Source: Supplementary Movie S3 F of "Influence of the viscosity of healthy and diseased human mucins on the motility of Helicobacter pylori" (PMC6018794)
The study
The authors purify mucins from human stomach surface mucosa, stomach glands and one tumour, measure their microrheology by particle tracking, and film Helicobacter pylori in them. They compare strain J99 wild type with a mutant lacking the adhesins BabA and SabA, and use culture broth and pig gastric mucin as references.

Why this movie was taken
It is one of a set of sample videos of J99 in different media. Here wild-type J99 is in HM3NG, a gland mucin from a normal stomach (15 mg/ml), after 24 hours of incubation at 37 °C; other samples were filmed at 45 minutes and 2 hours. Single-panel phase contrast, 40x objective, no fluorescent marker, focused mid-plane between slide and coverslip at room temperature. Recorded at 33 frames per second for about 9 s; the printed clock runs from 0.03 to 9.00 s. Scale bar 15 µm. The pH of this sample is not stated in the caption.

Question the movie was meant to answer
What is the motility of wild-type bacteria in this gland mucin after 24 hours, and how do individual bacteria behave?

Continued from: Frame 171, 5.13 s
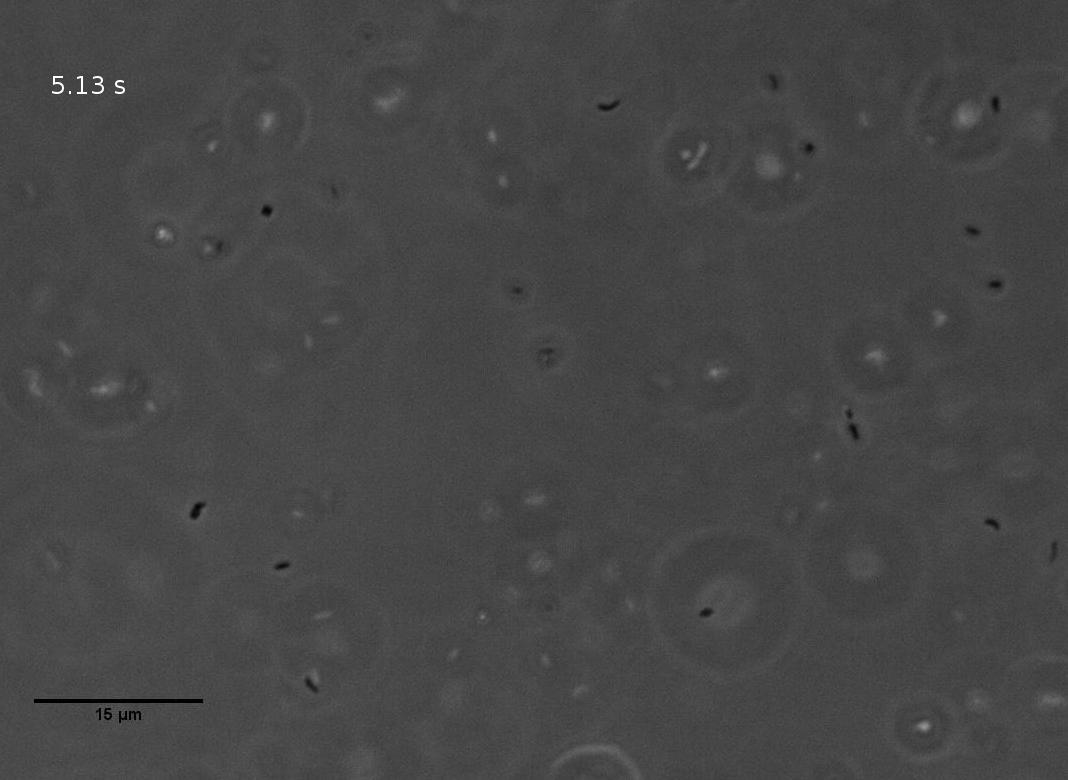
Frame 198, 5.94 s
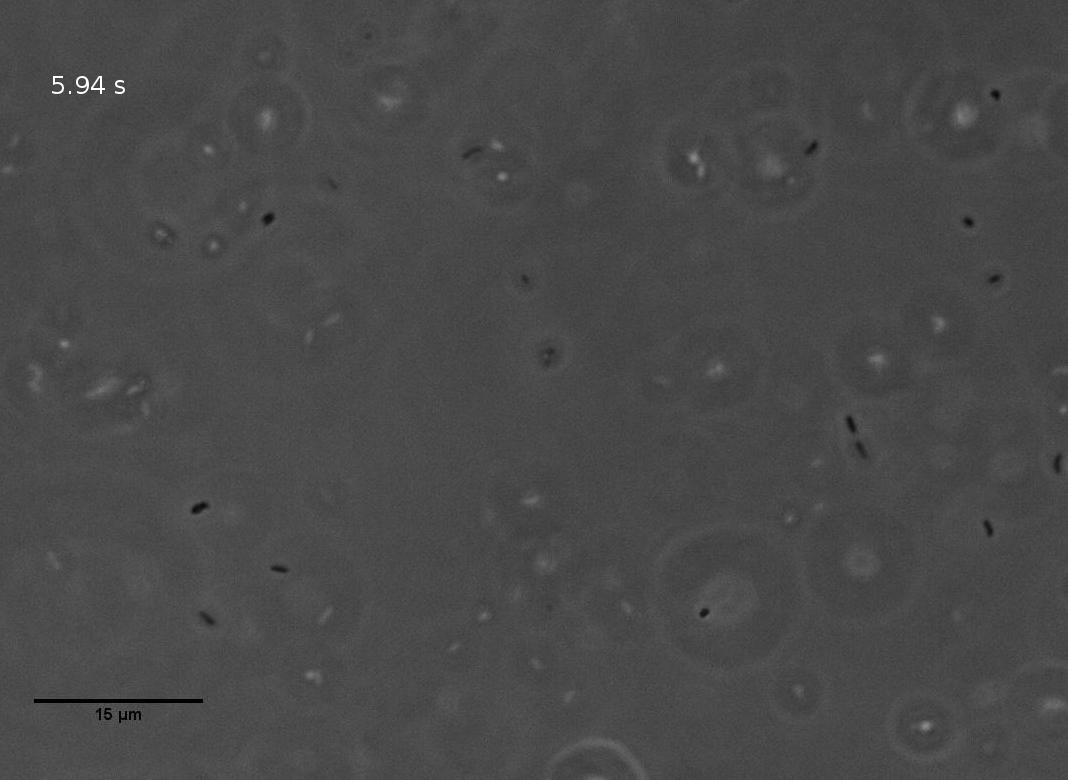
A long pause in this mucin is reversible. The curved upper-centre rod, after 2.4 s of rocking in place, starts to run at 5.16 s and covers about 13 µm in 0.8 s, near 14 µm/s at first and then 16 µm/s. Its bend flips from side to side seven or eight times a second again, so body rolling and travel resume together. This fits motors that had stopped and restarted better than firm adhesion. It passes a pale pair that stays put.

The top-edge swimmer that reversed backs up another 1.3 µm and then stays within about 0.5 µm, so here too a reversal leads into a pause. The cell that had skirted its pale neighbour after leaving the clump moves off about 4 µm, changing contrast as it leaves the focal plane, so it passed without lasting attachment. Another pale swimmer reaches the left-edge clump at about 15 µm/s; whether it binds cannot be told yet.

The slender bottom-edge cell speeds up past its neighbour to about 16 µm/s and then slows to 11 along a bending path, perhaps through lower thrust or tilt, while the right-edge swimmer holds about 10 µm/s. Most other focused cells still only turn and jiggle.

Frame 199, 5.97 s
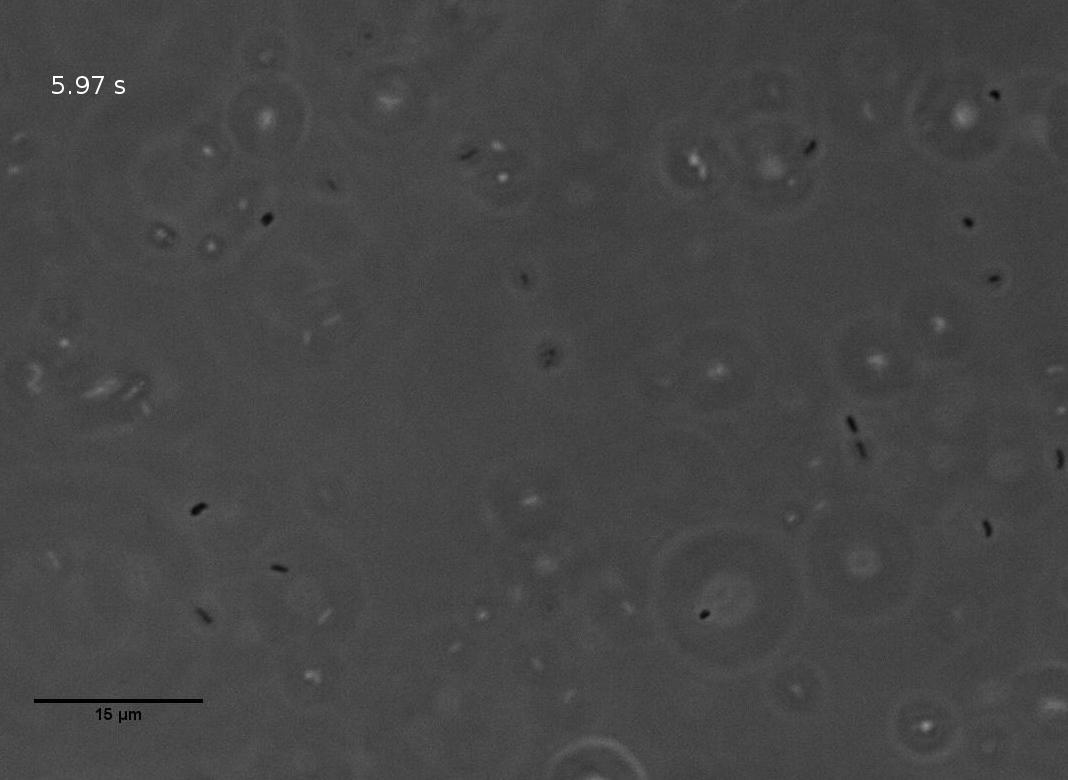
One frame interval (0.03 s) is too short to show a new change in behaviour: the population stays split between a few swimmers and a mostly non-swimming majority. The curved upper-centre rod advances about 0.5 µm along its existing heading, near 16 µm/s, while the pale pair it has just passed barely shifts. Its flagella are therefore probably still delivering the same thrust, with no sign that the neighbours or the mucin between them slowed or captured it.

Beside the left clump, the pale rod shifts only about 0.3 µm and its outline lengthens and splits into stripes, so it is probably tilting or changing depth. That step is too small to separate slowing, attachment and passage at another depth, so whether it binds remains open. Two pale cells at the left edge each shift about 0.5 µm, which may be swimming but needs a longer track. Most other focused cells move within the range expected of Brownian motion.

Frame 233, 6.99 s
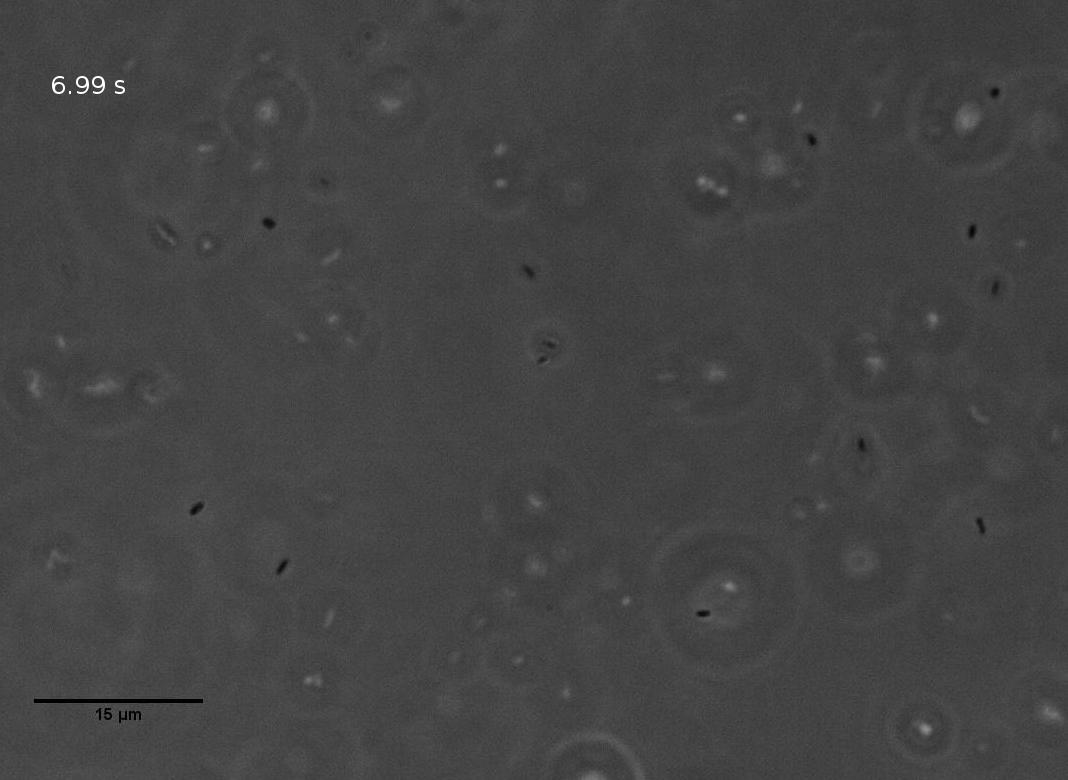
Flagellar thrust stays steady for at least a second in the active cells, so this mucin does not force stop-and-go swimming. A pale bacterium entering from the right edge covers about 16 µm in 1.02 s, at nearly constant speed on a gently curving path, while the pale cells it passes stay put. Another, rising from the lower right, holds a slower 11 µm/s. The curved upper-centre rod runs on at about 15 µm/s, fading through focus and continuing pale along its heading, so its earlier long stall left no lasting impairment.

The swimmer that reached the left clump is not captured. It passes along the clump and comes out on the far side, still near 15 µm/s. The profile left beside the clump is a resident cell that has been there since the start. A three-lobed clump in the upper right, static until now, moves about 2.3 µm while the large pale cell beside it barely shifts; a motile member may be towing it.

Two end-to-end rods on the right stay aligned as one fades and the pair foreshortens. They are probably linked and tilting together, perhaps daughters not yet separated, though chance alignment is possible. Most focused cells still only turn and jiggle.

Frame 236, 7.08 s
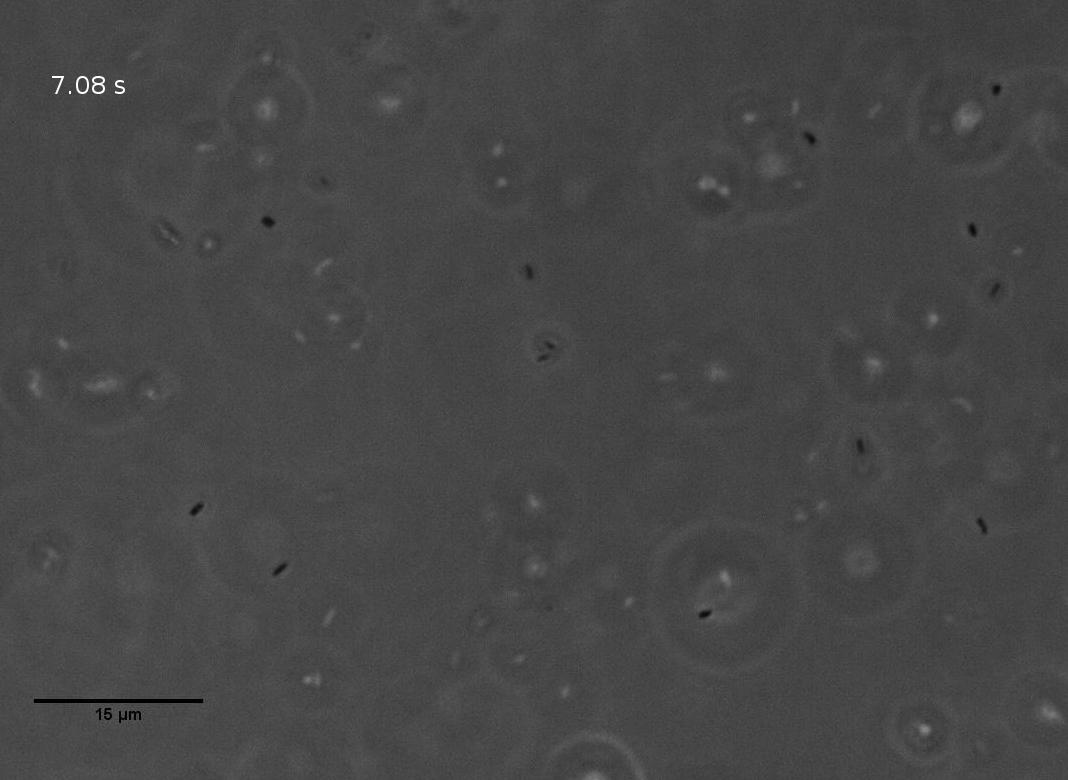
Two curved swimmers appear to roll about their long axes as they advance, as expected when the cell body counter-rotates against a spinning flagellar bundle. A pale rod on the right moves about 1.6 µm in 0.09 s, near 17 µm/s, while the convex side of its bend flips. The rod from the upper centre, now in the upper left, covers about 1 µm at roughly 12 µm/s as its outline kinks and then curves again. The flips could also be tilting, and three frame intervals are too few to give a rotation rate. In other work, H. pylori's helical body is known to add modestly to swimming speed, about 7–20% (PMC10058440).

Two further pale cells, in the upper right and below the upper-left swimmer, shift about 0.7–0.8 µm in steady small steps, so they may be swimming, though longer tracks are needed.

The resident profile beside the left clump stays put while its outline changes. Focused rods still mainly turn in place.

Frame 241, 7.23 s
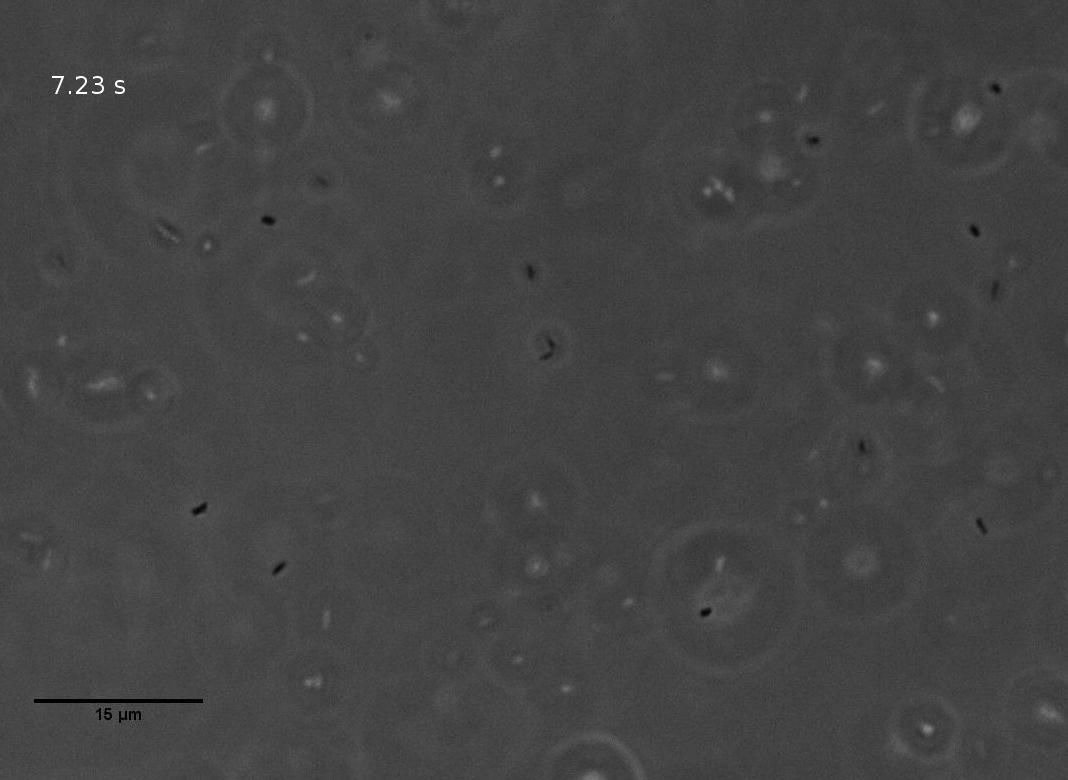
Several pale cells are now confirmed as swimmers, so motility after 24 hours is more widespread than the sharply focused cells suggest. The pale cell in the upper right advances another 1.4 µm in 0.15 s, near 9 µm/s, while changing contrast as it shifts in depth. The one below the upper-left swimmer adds about 1.1 µm, near 8 µm/s, and becomes a pale spot with a faint ring as it changes depth. Close neighbours of each barely move, arguing against flow and for flagellar thrust.

The curved rod on the right covers about 3 µm at roughly 20 µm/s, and the upper-left swimmer about 1.7 µm at 11 µm/s. Both keep their headings as their bends swap sides again; this repeated alternation, several times a second, favours body rolling over chance tilting.

Near the left edge, one of two overlapping pale profiles probably separates by 1.5–2 µm, suggesting that cells can pass close without sticking. The resident profile beside the left clump stays put, and the focused rods mostly shift by no more than about 0.4 µm.

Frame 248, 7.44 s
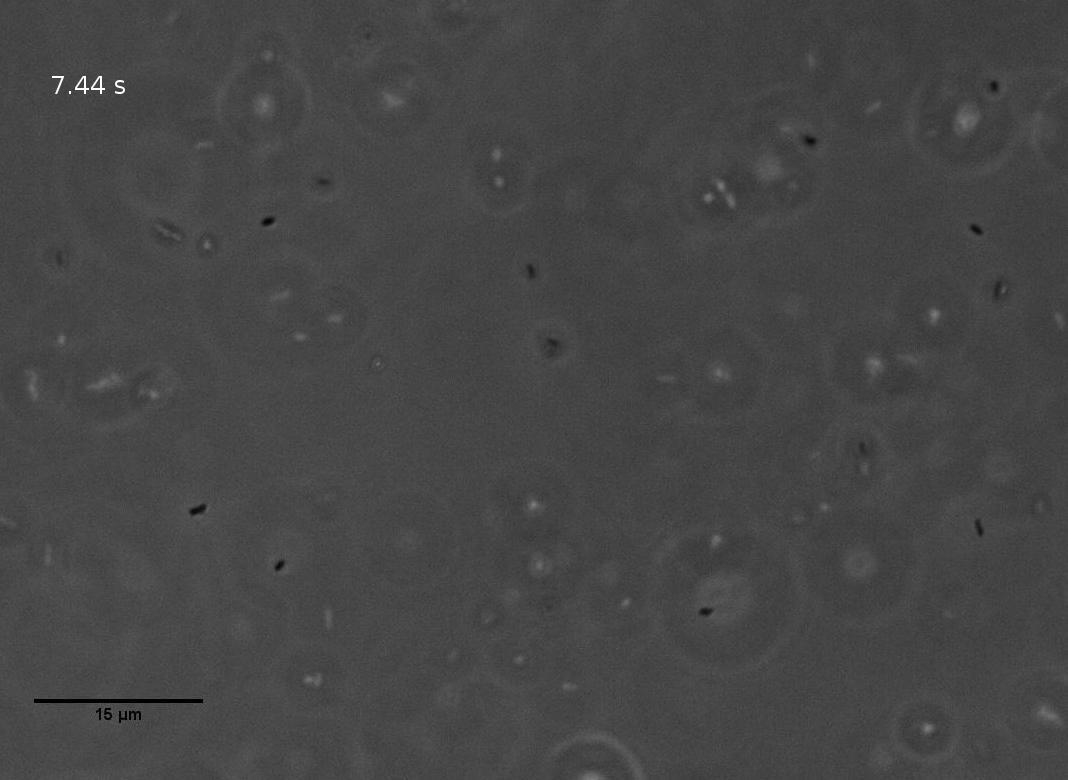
Swimmers keep up sustained thrust in several directions at once, most of them outside the focal plane. The curved rod on the right covers about 3 µm in 0.21 s, near 15 µm/s, and the upper-left swimmer slightly less, near 14 µm/s; both hold their headings while their outlines straighten. In the upper right, two pale cells separate, one at about 15 µm/s and the other near 11 µm/s. Their steps are even and their neighbours stay put, so independent flagellar propulsion explains them better than flow.

Another pale cell swims about 2.4 µm until it overlaps a darker rod near the right edge, which barely moves. They differ in contrast and so probably in depth, so this is not yet evidence of contact or adhesion. The pale cell that separated near the left edge has probably gone another 2.5 µm, supporting the view that it was not held.

Most focused rods still turn within a few tenths of a micrometre, their idle or tethered state unresolved.

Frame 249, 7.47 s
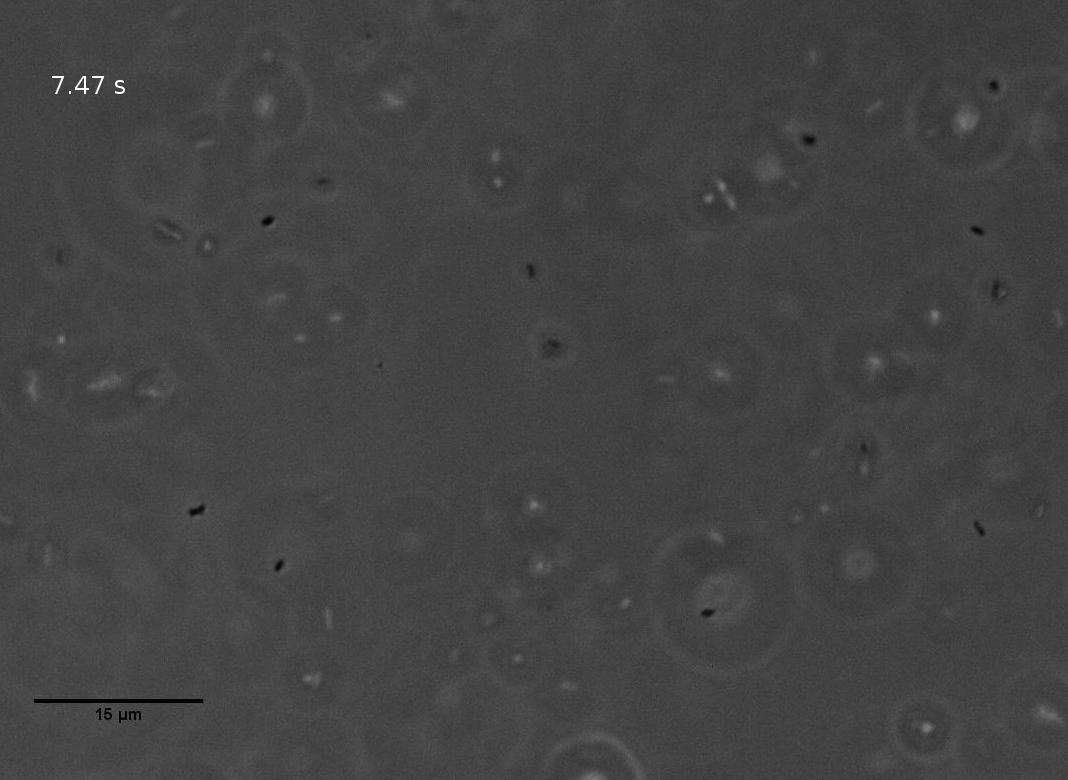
One frame interval (0.03 s) brings no new behaviour: a few bacteria keep swimming beside a majority that merely jiggle. The pale upper-left swimmer advances about 0.5 µm, in line with its recent pace, and its outline goes from nearly straight to arched while two pale neighbours hardly shift. Sustained flagellar thrust fits this, and the returning bend again suits body rolling, although tilting would look the same over one step.

To the right of that group, a very small round body turns from a pale ringed spot into a dark dot while shifting only about 0.2 µm sideways. It is the cell that had been swimming below the upper-left swimmer, now crossing the focal plane. Its shrunken, round outline is that of a rod seen nearly end-on, so it is probably swimming largely along the viewing axis and its sideways speed understates its motion.

The resident profile beside the left clump remains in place. The sharply focused rods move within Brownian range.

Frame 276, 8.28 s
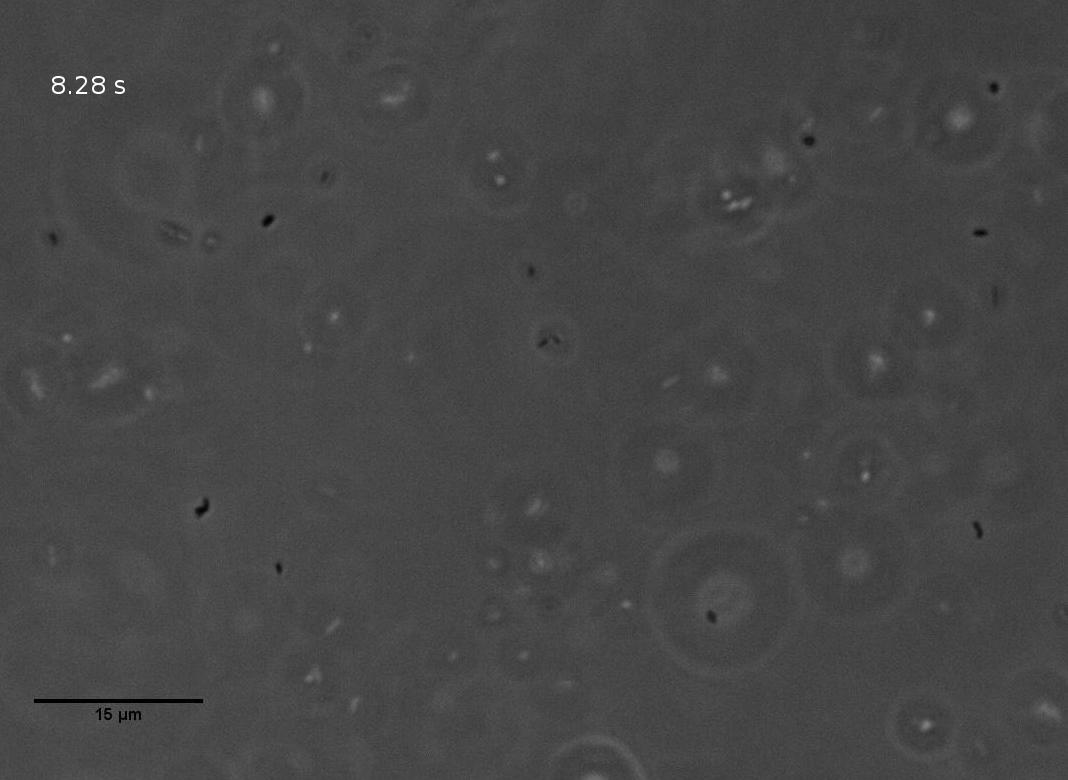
Close passage between bacteria in this mucin does not necessarily slow the swimmer. The pale cell that had overlapped a darker rod near the right edge emerges beyond it, sharpens into a dark rod as it crosses the focal plane, then fades. It covers about 7 µm in 0.54 s, near 14 µm/s, while the resident rod only wobbles in place, so no binding occurred.

Above the large ringed cell, another swimmer covers about 8 µm in 0.81 s, near 10 µm/s, growing into a broad ringed spot as it leaves focus. A third enters from the bottom edge at about 14 µm/s.

The small round cell passes right through focus, from dark dot to faint ring to pale spot, while moving about 3 µm sideways, several times farther than most non-swimming cells in that time. Steady passage through depth with little sideways travel fits a bacterium swimming nearly along the viewing axis.

The resident profile beside the left clump stays within about 1 µm. Most focused rods, including the bent one at lower left, only turn and jiggle.

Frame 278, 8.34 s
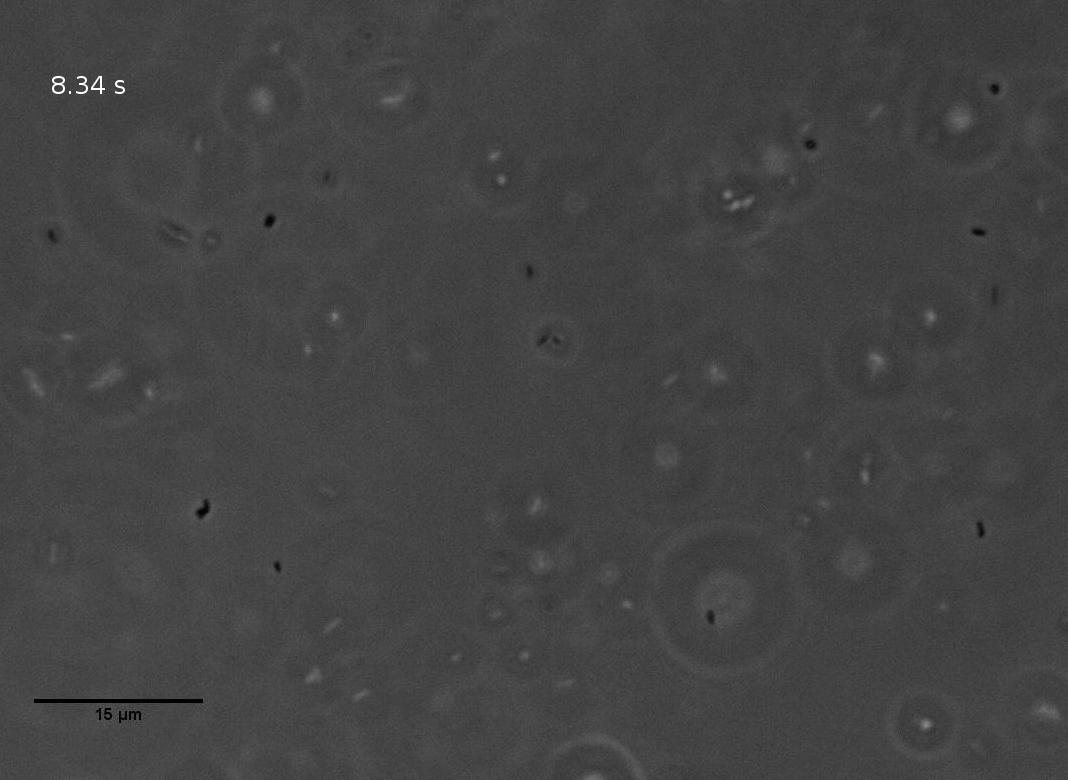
Flagellar thrust continues without interruption in the swimmers still in view, and the split population is unchanged over this 0.06 s. The pale rod that entered from the bottom edge advances about 1 µm in two similar steps, near 16 µm/s. Its body swings from steep to shallower as it goes, which could be a bend in its path, rolling of a curved body or tilt. The ringed swimmer above the large ringed cell adds about 0.5 µm, near 8 µm/s, in line with its earlier pace.

Left of centre, the small cell that had just crossed the focal plane shifts about 0.7 µm and spreads into a faint ring. It is moving away from focus on the heading it already had, so swimming largely along the viewing axis remains the best explanation.

Several focused rods turn within about 0.4 µm, and the bent profile near the right edge straightens, which fits Brownian rotation of idle or loosely held cells.

